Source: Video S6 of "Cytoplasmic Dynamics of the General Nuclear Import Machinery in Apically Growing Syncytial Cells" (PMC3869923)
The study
The authors tag two nuclear import proteins, KapA (importin-α) and KapB (importin-β1), in the filamentous fungus Aspergillus nidulans, whose hyphae are long, multinucleate cells growing at the tip. They film where the proteins are in living hyphae and test the roles of the cytoskeleton and its motors.

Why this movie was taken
It is part of the motor tests. The strain carries a deletion of uncA (ΔuncA), the gene for kinesin-3, a motor linked in earlier work to transport along detyrosinated microtubules. KapB is fused to GFP; earlier work located it at the nuclear envelope. A single panel shows the GFP signal, apparently in inverted grey (darker = more signal). The clock is in seconds, from 0.00 to 7.20 over 49 frames (about 0.15 s apart); playback is 7 frames per second. No scale bar is visible in the supplied frames, and neither end of the hypha is labelled as the tip.

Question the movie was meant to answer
In a hypha without UncA, where is KapB::GFP, and how, if at all, does the signal in the cytoplasm move over a few seconds?

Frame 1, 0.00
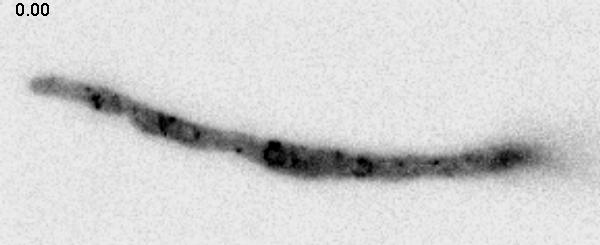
Importin-β1 (KapB) carries cargo into nuclei, either directly or through the adaptor importin-α (KapA). Work in other eukaryotes shows how: it binds FG-repeat nucleoporins to cross the nuclear pore, RanGTP releases the cargo inside, and the carrier returns to the cytoplasm (PMC7891619). In a hypha many nuclei share one long cytoplasm, so carriers could reach them by diffusion, by bulk flow, or with help from motors on microtubules. This strain lacks UncA, the kinesin-3 linked to detyrosinated microtubules, so the movie tests whether cytoplasmic KapB still moves without it.

At the start, KapB::GFP is in two main pools. It is concentrated in uneven rims around paler interiors: a large dark structure about midway along the hypha, a smaller ring roughly three hyphal widths beyond it, and a fainter oval on the other side. These are probably nuclear envelopes with docked carrier, though the small ring is only about half as long as the oval and could be another compartment. The rest fills the cytoplasm as a diffuse haze with small, darker spots, some apart from any obvious rim. Those spots could be KapB on cytoplasmic structures or grazing views of nuclear envelopes. One end of the hypha leaves the focal plane, so its blurred signal is hard to assign; the other is narrow, rounded and in focus, as a growing tip would be. A single frame cannot show whether any of this moves.

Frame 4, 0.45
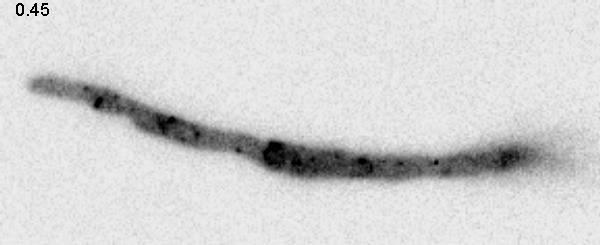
Cytoplasmic KapB structures shift locally over this half second, but none makes a clear run along the hypha. The plainest change is near the narrower, in-focus end, where a loose cluster of KapB::GFP spots becomes two stacked spots and then one compact, tilted body, while staying at almost the same place along the cell. Separate structures may be drawing together, or one irregular structure may be turning or shifting in depth. Thermal jostling could do this as well as a remaining motor such as dynein, so it says little yet about transport without UncA.

Elsewhere, the large dark structure and the small isolated spots on either side of it hold their positions, so the whole cytoplasm is not streaming past. The small ring beyond the large structure becomes less distinct, probably because its envelope tilted or left focus. Freely diffusing KapB would remain a haze, so its movement cannot be followed here.

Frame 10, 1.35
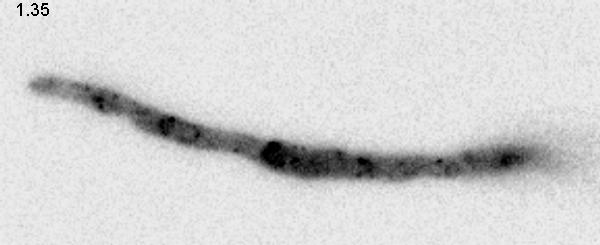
KapB-bearing structures keep rearranging in place, still without a sustained run along the hypha. The compact body near the narrow, in-focus end reopens into two touching spots by 1.35 s, about where it was. That weakens the earlier idea that separate structures were joining for good. More likely, closely packed or tethered spots are jostling and turning at the limit of resolution, by thermal motion or small active pushes.

Farther along, KapB outlines a paler oval, clearest near 1.20 s, with heavier patches at both ends. This is probably a nuclear envelope with unevenly distributed carrier, making some nearby "cytoplasmic" spots likely parts of its rim. The small ring beyond the large structure sharpens around 0.75–0.90 s and then blurs again, which favours tilt or focus over loss of KapB. The isolated spots shift only slightly as they fade, so loss of UncA has not left obvious streaming, though slower or rarer transport remains possible.

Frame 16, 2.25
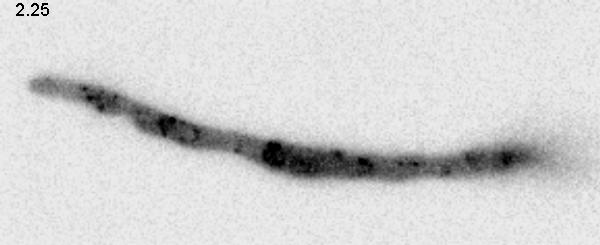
A KapB-bearing structure can still travel along the hypha without UncA. The small isolated spot toward the out-of-focus end runs along the cytoplasm toward the large dark structure, advancing at every time point and covering nearly one hyphal width in 0.9 s. A fainter spot ahead holds its place as the gap closes, and the darker body behind also stays put, so bulk flow or drift of the cell is unlikely. Steady one-way steps also fit thermal jostling poorly, so the earlier picture of purely local movement needs revising.

A remaining motor is probably pulling it, perhaps dynein or kinesin-1 on microtubules. With the tip unlabelled, direction cannot identify which, and KapB may be riding on a larger carrier.

Elsewhere, the oval rim stays in place, consistent with a nuclear envelope. In the narrow-end cluster, the upper of the two touching spots moves off toward that end by about a third of a hyphal width, while the lower one and the distinct spot at the cluster's outer edge hold their places. That separation, at less than half the runner's pace, could be a weak or hindered pull or just a loosened contact. Transport is thus selective: one structure runs, one shifts, and most neighbours do not.

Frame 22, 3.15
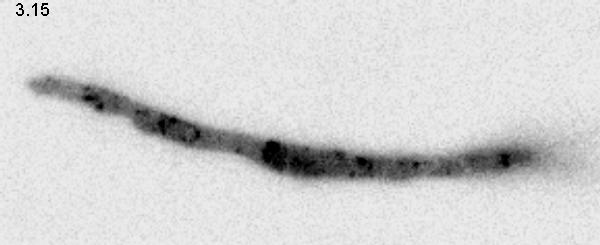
The travelling KapB structure has stopped, so its transport without UncA came as a short run followed by a pause. From 2.25 to 3.15 s the spot keeps a nearly constant gap from the fainter one ahead, and both hold their places along the hypha. A cargo that has detached from its microtubule, or met a tether or a stalled motor, would behave this way; the movie cannot separate these. The abrupt change from steady advance to rest again argues against bulk flow. The body ahead, which earlier appeared as the small ring, now shows as two dark parts but also stays put.

Near the narrow end, the KapB spots regroup into a few darker clumps without leaving the area, which fits continued local jostling. The oval rim becomes more complete around its paler interior while staying in place, supporting its reading as a nuclear envelope, probably now better in focus. A small spot by the cell edge near the two-part body is distinct only at 3.15 s, so its origin is unclear.

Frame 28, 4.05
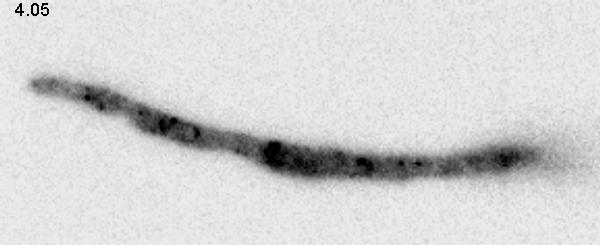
The KapB structure that ran earlier remains parked, extending its pause to well over a second. From 3.15 to 4.05 s it and the spot ahead keep their places and spacing, with only jitter. Free particles this small would probably wander further, so both may be held by a tether, a microtubule or crowded cytoplasm. The leading spot becomes sharper and darker from about 3.75 s without moving, which fits a small shift in depth better than newly gathered KapB.

The two-part body also stays put. The small spot by the cell edge near it fades after 3.15 s but reappears faintly at the same place at 3.60 s, so it is more likely bobbing through focus than passing along the hypha. KapB spots near the narrow end keep regrouping locally, and the oval nuclear rim holds position. No new run appears, so directed movement without UncA looks intermittent here, though one run cannot give a frequency.

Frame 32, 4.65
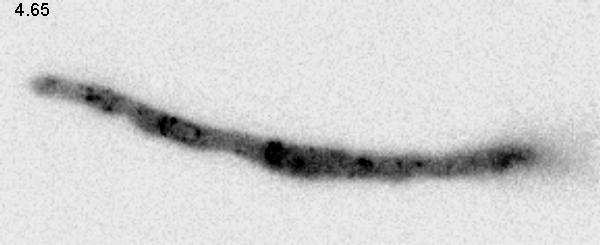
A second KapB structure starts to run, this time in the opposite direction. A faint spot first seen close to the very end of the narrow tip-like end moves inward, away from that end, by equal steps after 4.20 s, covering about three-quarters of a hyphal width by 4.65 s. The lowest spot of the narrow-end cluster also moves inward, by about a third of a hyphal width, while the cluster's other spots barely shift. Neighbours staying put argue against flow, so ΔuncA hyphae probably keep motor-driven movement in both directions. If this end is the growing tip, inward movement would fit dynein, since microtubule plus ends in A. nidulans face the tip (PMC9802684).

The first runner stays parked at nearly constant spacing from the spot ahead. That leading spot fades by 4.65 s; since it darkened earlier without moving, a change in depth fits better than gain and then loss of KapB.

The KapB-rich body near the out-of-focus end is compact at 4.05 s, then drawn out obliquely toward that end by 4.50–4.65 s, while its inner part barely moves. This could be a nucleus tilting or being stretched by forces on its envelope, or a second structure shifting beside it. Blur there prevents calling it transport. The oval rim holds its place.

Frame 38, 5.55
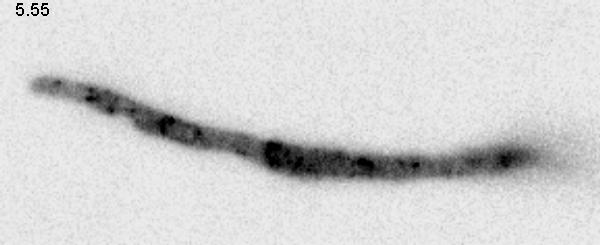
Movement away from the narrow end slows and turns. The faint KapB spot that had set off inward goes on until about 5.25 s, ending a run of roughly one hyphal width, then drifts a little back. The lowest spot of the narrow-end cluster does the same: it adds about a quarter of a hyphal width inward by 5.25–5.40 s and then begins to return. Run, pause and reversal are familiar from motor-driven cargo such as fungal early endosomes (PMC4148197), though a slackening tether could also let a spot fall back.

A third spot, between the oval nucleus and the narrow-end cluster, barely moves until about 5.25 s. It then takes two similar steps toward the narrow end by 5.55 s, covering roughly a quarter of a hyphal width. Nearby clumps do not shift with it, so drift of the whole cell is unlikely, but two steps cannot exclude jostling. So KapB structures only a few hyphal widths apart move in opposite directions, which no single stream could produce.

The earlier runner stays parked. The elongated body near the blurred end is compact again, which favours tilt or focus over lasting stretch. The large dark structure now resolves into dark patches around a paler centre, supporting its reading as a nucleus with KapB on its envelope.

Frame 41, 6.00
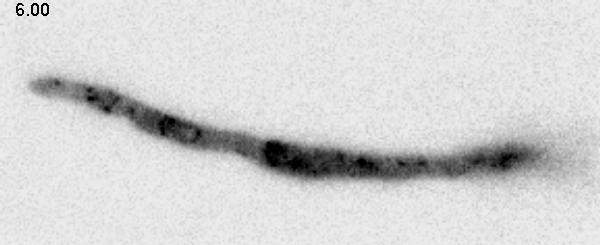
The first KapB runner leaves its parking place and heads back toward the blurred end. The isolated spot on the far side of the two-part body moves by about a quarter of a hyphal width from 5.55 to 6.00 s, one way at each time point, after jittering in place for about three seconds. It fades as it goes. This is opposite to its earlier run and about half as fast, so a brief pull from an opposing motor or the recoil of a tether fits better than thermal drift; the spot ahead has not moved.

The spot between the oval nucleus and the narrow-end cluster stays where its two steps ended, with only slight jitter through 6.00 s. That makes jostling at least as likely as a motor-driven start. The lowest cluster spot slips back toward the narrow end, and the faint spot nearer that end stays about where its inward run left it.

The KapB-rich body near the blurred end lengthens obliquely again without clearly travelling. Its repeated change of shape fits tilting or bobbing through focus. The oval nucleus keeps its place and its KapB rim. Without UncA, KapB structures thus remain mobile in both directions, with short excursions and pauses.

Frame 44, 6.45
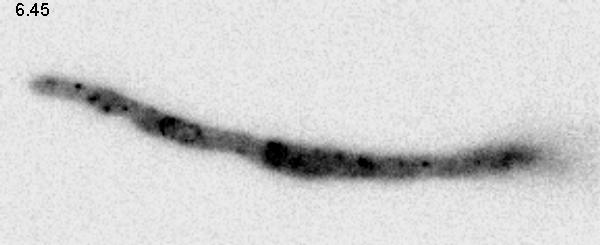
A KapB structure runs toward the narrow end of the ΔuncA hypha. The spot at the outer edge of the narrow-end cluster leaves it and advances toward that end in three similar steps, about half a hyphal width in 0.45 s. That is close to the pace of the first run and in the same direction along the cell. Its two nearest neighbours hold their places, so local flow or drift of the whole hypha is unlikely.

Two other spots move the same way. The one between the cluster and the oval nucleus resumes, with lengthening steps that add up to about a quarter of a hyphal width, so its earlier shift and pause look more like stop-and-go transport than the jostling I favoured. The faint spot nearer the end, which had run inward, now heads back outward by about a third of a hyphal width. A cargo reversing like this suggests opposing motors, or one motor on microtubules of mixed polarity, rather than a single direction of transport.

The first runner stops its backward movement after 6.15 s and looks darker, so its earlier fading was probably a focus change. The oval nuclear rim stays in place.

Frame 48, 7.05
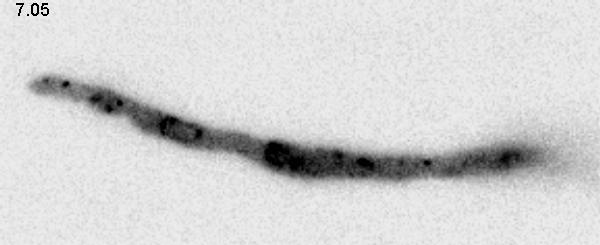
The KapB run toward the narrow end keeps going, so directed transport without UncA can be sustained for over a second. The spot that left the narrow-end cluster advances in four near-equal steps toward that end, adding roughly half a hyphal width by 7.05 s without pausing. The two clumps it left behind stay put or edge slightly the other way, which again argues against flow. The faint spot ahead of it also creeps outward, more slowly, so the gap between them closes.

The follower, between the cluster and the oval nucleus, also moves every time. Its steps shorten after 6.60 s, and it veers across the hypha as it nears the cluster. It darkens too, perhaps by entering better focus, so a slower or hindered carrier is likely.

In A. nidulans, microtubule plus ends face the hyphal tip (PMC9802684). The narrow end is rounded and in focus, so it is probably the tip. A kinesin other than UncA would then fit these outward runs, such as kinesin-1 or the second kinesin-3, UncB (PMC3237463), and dynein the inward one; if it is not the tip, the roles reverse. The first runner rests at its new position and the oval KapB rim stays in place, so transport remains selective.

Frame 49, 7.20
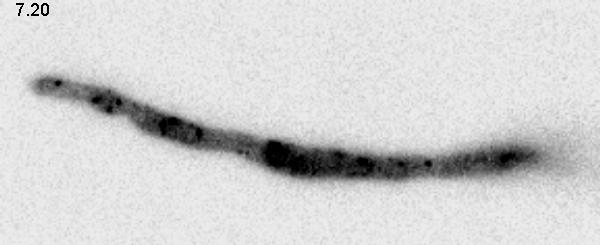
The KapB runner near the narrow end is still moving when the movie ends, so this run without UncA has no observed stop. It takes another step toward the narrow end, at least as long as its recent ones, while the cluster behind holds its place. The follower barely moves beside that cluster, as if its carrier has detached, been hindered or met a tether.

On the far side of the two-part body, the spot that once lay ahead of the first runner is still at its old position. The first runner now lies nearly twice as far from it as when it parked, so its backward shift has lasted. Both spots look heavier and the oval rim less even, but the whole hypha appears darker in this last frame, so none of this shows KapB being gained or redistributed.

Over 7.2 s, ΔuncA thus leaves KapB at probable nuclear envelopes and still permits intermittent, selective transport in the cytoplasm, in both directions. UncA is not essential for these movements, but a reduction in their speed or frequency cannot be judged from this movie alone.

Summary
Importin-β1 (KapB) carries cargo through nuclear pores and must be available to many nuclei in one shared cytoplasm. Throughout this ΔuncA movie, KapB::GFP marks probable nuclear envelopes, most clearly the oval rim, as well as cytoplasmic haze and small spots. Until about 1.35 s, the spots mostly jostle in place. One spot then runs almost a hyphal width toward the narrow end by 2.25 s and pauses for about three seconds. Between about 5.4 and 6.15 s it moves back over about half that distance and stays there. Meanwhile, from about 4.05 to 5.25 s, a faint spot at the narrow end runs inward by about one hyphal width, then slowly returns. The lowest spot of the narrow-end cluster makes a similar, shorter excursion. From 6.00 s, a spot leaves that cluster and covers well over a hyphal width toward the narrow end until the movie stops; it is distinct from the faint spot ahead of it. A follower moves more haltingly. Most neighbours stay put and movements oppose each other, so selective, motor-driven transport is likelier than streaming.

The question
The movie answers this largely. Without UncA, KapB is at probable nuclear envelopes (oval rim, clear at 4.65 and 6.00 s), in diffuse cytoplasm and in discrete spots. The spots mostly shift locally, but three make directed runs: two toward the narrow end (1.35–2.25 s and 6.00–7.20 s) and one away from it (4.05–5.25 s). UncA is therefore not essential for every movement. The study's separate KapB::GFP movie in vegetative hyphae, without this deletion (Video S1), has patches running both ways, the fastest at about two hyphal widths per second against about one to one and a half here. Loss of UncA may thus slow transport, but one hypha of each, filmed at different frame rates, cannot establish it. The movie cannot name the remaining motor. Diffusing KapB stays unresolved, and identifying nuclei would need a second marker.

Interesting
First, movement is bidirectional without kinesin-3. The narrow end looks like a rounded tip; if so, plus ends face it (PMC9802684), the inward run would suit dynein, and the outward runs another kinesin. Early endosomes, one possible carrier, use kinesin-3 rather than kinesin-1 to reach plus ends (PMC9802684), so the second kinesin-3, UncB (PMC3237463), mixed microtubule polarity or a different carrier deserves testing. Confidence is moderate for the two directions, low for the motors. Tracks in kinA, uncB and dynein mutants, with the tip and plus ends marked, and colocalization with RabA would help.

Second, two runners reverse: the first goes back at about half its outgoing pace after a long pause, and the faint spot turns round after its inward run. Opposing motors or tether recoil could do this. Confidence is high that the spots are displaced, low for the cause. Faster imaging with labelled microtubules, with and without depolymerization, could separate these.

Third, KapB is uneven around the oval nucleus, with persistent heavy patches at its ends. Clustered pores or docked carrier are possible, but so are tilt and nearby spots. Confidence is low to moderate; z-stacks with a tagged nucleoporin would distinguish these.

